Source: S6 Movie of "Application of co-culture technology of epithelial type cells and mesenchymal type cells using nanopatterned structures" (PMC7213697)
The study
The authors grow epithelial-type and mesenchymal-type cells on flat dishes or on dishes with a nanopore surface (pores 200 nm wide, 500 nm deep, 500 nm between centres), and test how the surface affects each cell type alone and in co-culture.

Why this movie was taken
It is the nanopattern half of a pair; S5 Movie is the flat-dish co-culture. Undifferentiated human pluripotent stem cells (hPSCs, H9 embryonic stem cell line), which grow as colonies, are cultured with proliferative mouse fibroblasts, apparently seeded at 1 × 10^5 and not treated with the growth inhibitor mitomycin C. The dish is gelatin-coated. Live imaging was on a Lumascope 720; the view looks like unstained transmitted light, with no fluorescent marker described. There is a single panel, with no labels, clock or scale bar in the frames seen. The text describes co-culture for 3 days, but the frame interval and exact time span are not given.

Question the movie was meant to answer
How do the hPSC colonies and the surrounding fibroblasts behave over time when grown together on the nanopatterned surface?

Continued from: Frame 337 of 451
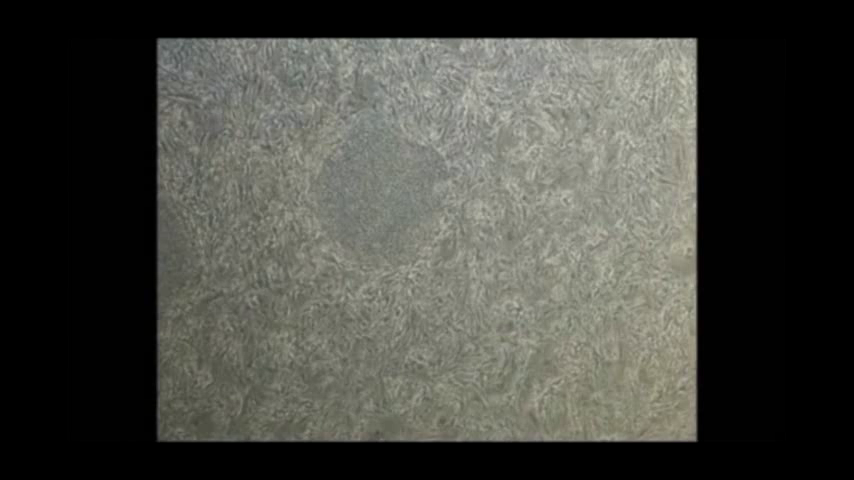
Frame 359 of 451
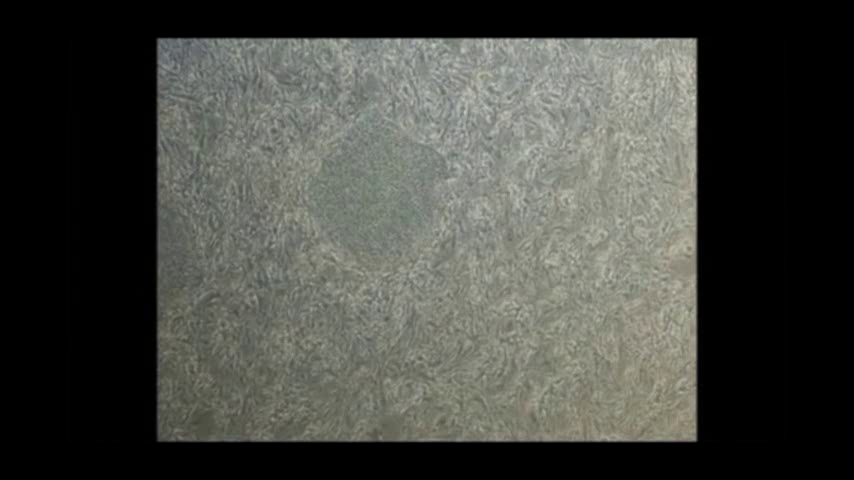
The hPSC colony recovers its lower-right flank and pushes out a little to the left and below. The oblique lower-right side I described fills out by mid-interval and stays full, so that late encroachment was transient or an imaging effect, not fibroblast invasion. The left and lower margins end only a few percent farther out, close to edge blur. Division within the colony with edge cells spreading could drive this, but neither is resolved; the dense interior grain remains compatible with packed hPSCs.

A shallow notch appears beneath the right shoulder at the same time and persists, with bright, slender material lying in it. Fibroblasts probably resist the colony there while the edge beside them advances, leaving the shoulder as a small corner.

The surrounding fibroblasts keep their crowded swirls and rows with little rearrangement, slower still than before. The far-left border becomes less crisp, but the area behind it keeps its own territory and now shows the same fine grain as the main colony, which strengthens the reading of a second colony.

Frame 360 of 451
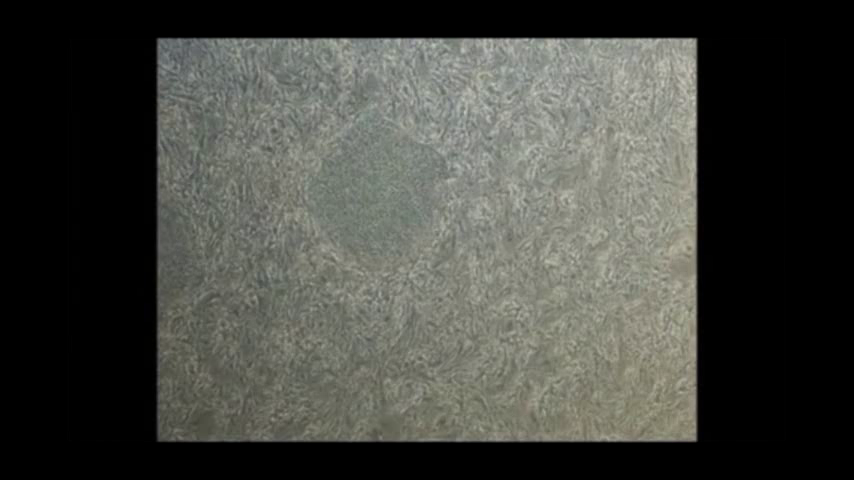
Neither population visibly changes over this single frame step. The hPSC colony keeps its outline, including the notch beneath the right shoulder with slender material still lying in it, so the small gain to the left and below is neither extended nor lost. One step is too short to tell whether a new growth bout has begun.

The fibroblasts hold their swirls and parallel rows almost body for body, even to the colony's right, where the slight differences amount to softer texture and brightness rather than cell movement. Cell rearrangement is therefore slow relative to one frame step, as expected in a crowded layer where neighbours limit each crawling cell. This says nothing new about whether the pores slow them. The small ring-like bodies among these fibroblasts stay single and in place, so division remains unproven.

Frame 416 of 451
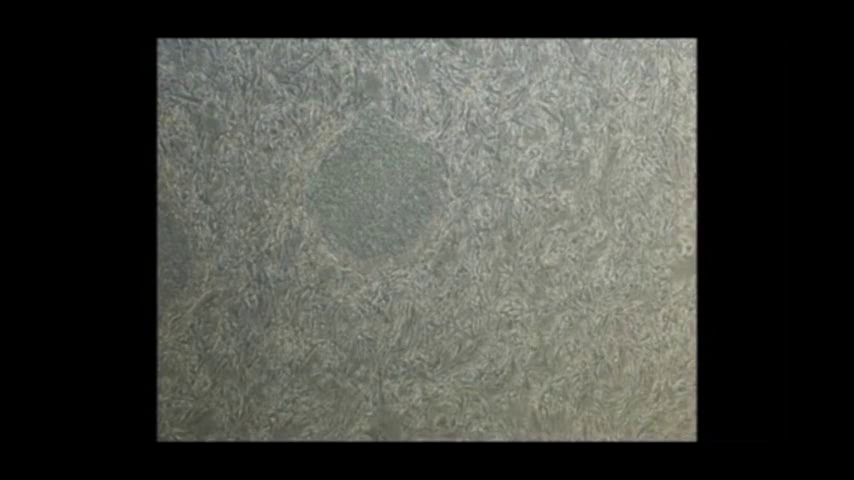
The hPSC colony fills in the notch beneath its right shoulder and otherwise almost holds its ground. The notch is gone early in the interval, and the right side stays a smoother, fuller arc. Edge cells probably spread into it as the fibroblasts there yielded, with actin tension rounding off the corner, so the resistance I inferred was temporary. Overall width gains only a few percent, mostly on the left, and the upper peak looks blunter by the end, so growth is levelling off. The interior stays evenly grained, and no fibroblast visibly enters.

Where the notch was, a thin, bright strand forms along the colony edge and lasts for much of the interval before becoming less distinct. It is probably a fibroblast aligned along the border, or the border itself.

The outer fibroblasts have nearly stopped: their pattern stays recognisable across the whole interval, whereas at the start it was lost within about five frames. Crowding that locks cells against their neighbours is the likely cause, and it would also resist the colony's edge. To the colony's right, a ring-like cell becomes clearer from mid-interval. At the far right margin, the spot held earlier by a single ring-like cell comes to show two bright, rounded bodies side by side early on, and they stay together to the end. The second could be a daughter or a neighbour that rounded up; no division is seen.

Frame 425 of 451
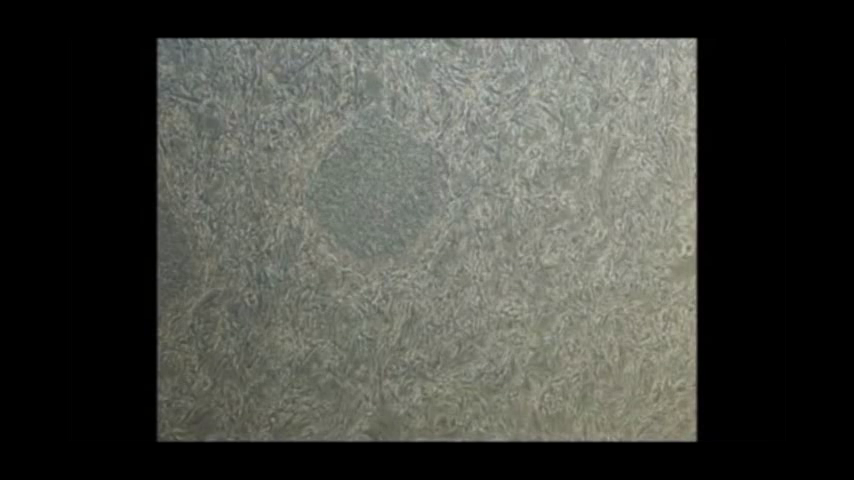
The hPSC colony and the fibroblasts stay in balance over this short interval. The colony keeps its blunt-polygon outline and grained interior, with no gain beyond edge blur and the former notch still filled, so that reshaping has held. Slender material continues to run along the oblique lower-right flank, probably fibroblasts guided along the colony edge, and none visibly enters.

To the colony's right, the fibroblasts keep nearly the same rows and neighbours, including a slender dark body or cell border and the ring-like cell beside the swirls. Crowding probably limits net movement here; a separate effect of the pores cannot be told apart.

The two rounded bodies at the far right margin stay together without clearly spreading or separating. If the movie spans three days, this is only about an hour and a half, so recent daughters and two weakly attached cells both remain possible, and proliferation is still unproven.

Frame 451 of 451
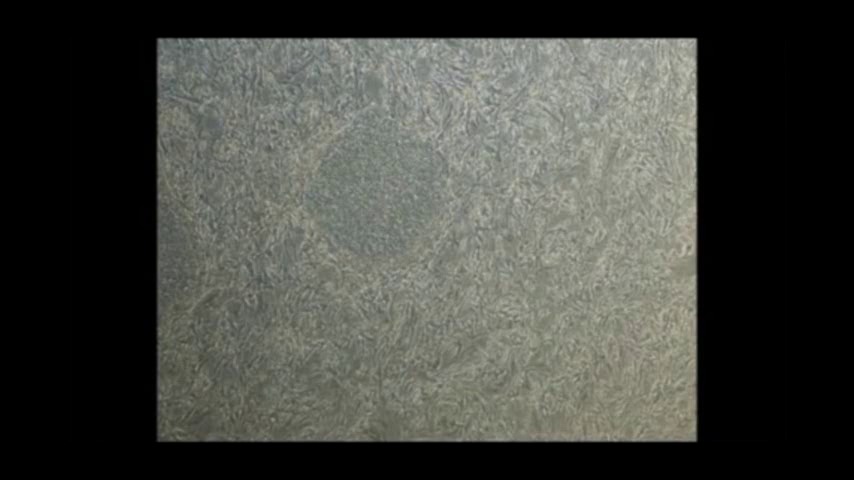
The co-culture ends with the two populations still segregated: the hPSC colony keeps its size and blunt-polygon outline within edge blur, so its growth has levelled off. Its interior stays densely grained and no fibroblast visibly enters. Slender material still follows the oblique lower-right flank, probably fibroblasts guided along the edge. Across the movie, a long, mostly gradual expansion that slows late fits a cohesive colony growing from within while junctions and edge tension exclude its neighbours, though neither its divisions nor its junctions are resolved.

The outer fibroblasts keep their rows and swirls almost unchanged, and the slender dark body to the colony's right stays in place, as expected in a layer crowded enough to arrest. The ring-like cell nearby persists through most of the interval, then blurs. The two bodies at the far right margin remain together but become less round and more curved, perhaps starting to spread, so daughters remain possible but unproven. Any effect of the pores needs comparison with the flat-dish movie.

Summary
Undifferentiated hPSCs and fibroblasts share this surface but stay sorted: one cohesive domain, almost certainly an hPSC colony, expands among fibroblasts that never visibly enter it. The domain is nearly round and changes little in area up to about frame 80. It then grows mostly gradually, roughly doubling its area by frame 243, slows, and levels off after about frame 400. It ends about 1.7 times as wide, with roughly two and a half to three times the starting area. That rules against a closing gap. The repeated "bouts" and "holds" I described mostly reflect uneven sampling and edge blur. A second smooth domain at the far left also extends into view and persists, probably another colony. Division inside, with edge-cell spreading, probably drives growth, while cadherin junctions and the contractile actin fence and large edge adhesions known to ring hPSC colonies [PMC6802214] probably keep the border closed; none of these is resolved. The fibroblasts change from short, refractile bodies, whose pattern is lost within about five frames, into finer, slender cells in rows and swirls that barely move after about frame 350. Real times are unknown.

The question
The movie answers this partly. On the nanopatterned surface the colony persists, enlarges and stays separate (frames 1, 143, 243, 337 and 451), while the fibroblasts move actively at first and then become nearly arrested (frames 27, 243 and 416). In the flat-dish movie the colony gains no lasting area, and by the end its interior is as coarse as the fibroblast layer and its border is hard to find. Fibroblast overgrowth, colony differentiation or piling-up could each explain that loss. The contrast fits a pattern that helps the colony survive among proliferating fibroblasts, but it rests on one main colony per surface, and the flat-dish fibroblasts look finer and more closely packed from the start. The fibroblasts slow on the flat dish too, so arrest is not specific to the pores. Fibroblast proliferation is unproven: finer spacing suggests denser packing, but no division is identifiable. Pluripotency is untested without markers.

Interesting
1. The fibroblast layer arrests. Its pattern survives about five frames early, about twenty by frame 261 and more than a hundred from frame 351, at the same pace near and far from the colony, and colony growth levels off not long afterwards. Crowding is the likeliest cause; medium exhaustion, or a shorter interval between frames, could also do it. Sure of the slowing within the movie, unsure of the cause. Test: count labelled nuclei against cell speed, refresh the medium, and check the time stamps.

2. If the movie spans three days, the colony's growth is close to ordinary. H9 cells feeder-free grew at about 0.018 per hour over three days [PMC8806349], a doubling in roughly 38 hours, which predicts about 3.7-fold more cells against a two-and-a-half to threefold gain in area. H9 cells also become smaller as colonies pack [PMC9656397], so no large deficit need be invoked. Low confidence, because the duration is unknown. Test: label nuclei and measure colony thickness and EdU uptake.

3. The colony's border stays compact on the pores, although 800 nm ridges and grooves shrink hPSC edge adhesions and distort their rounded colonies [PMC6802214]. Here the outline does go from nearly round to a blunt polygon, with the top and left advancing most and the lower and right margins less. Local fibroblast resistance, or altered edge adhesions, could produce this. Moderately sure of the shape, unsure of the cause. Test: stain paxillin and actin at colony edges on both surfaces, with and without fibroblasts. The fibroblast swirls need no such explanation, since confluent fibroblasts form them on ordinary dishes [PMC7719137], and their local alignment rises only slightly here.

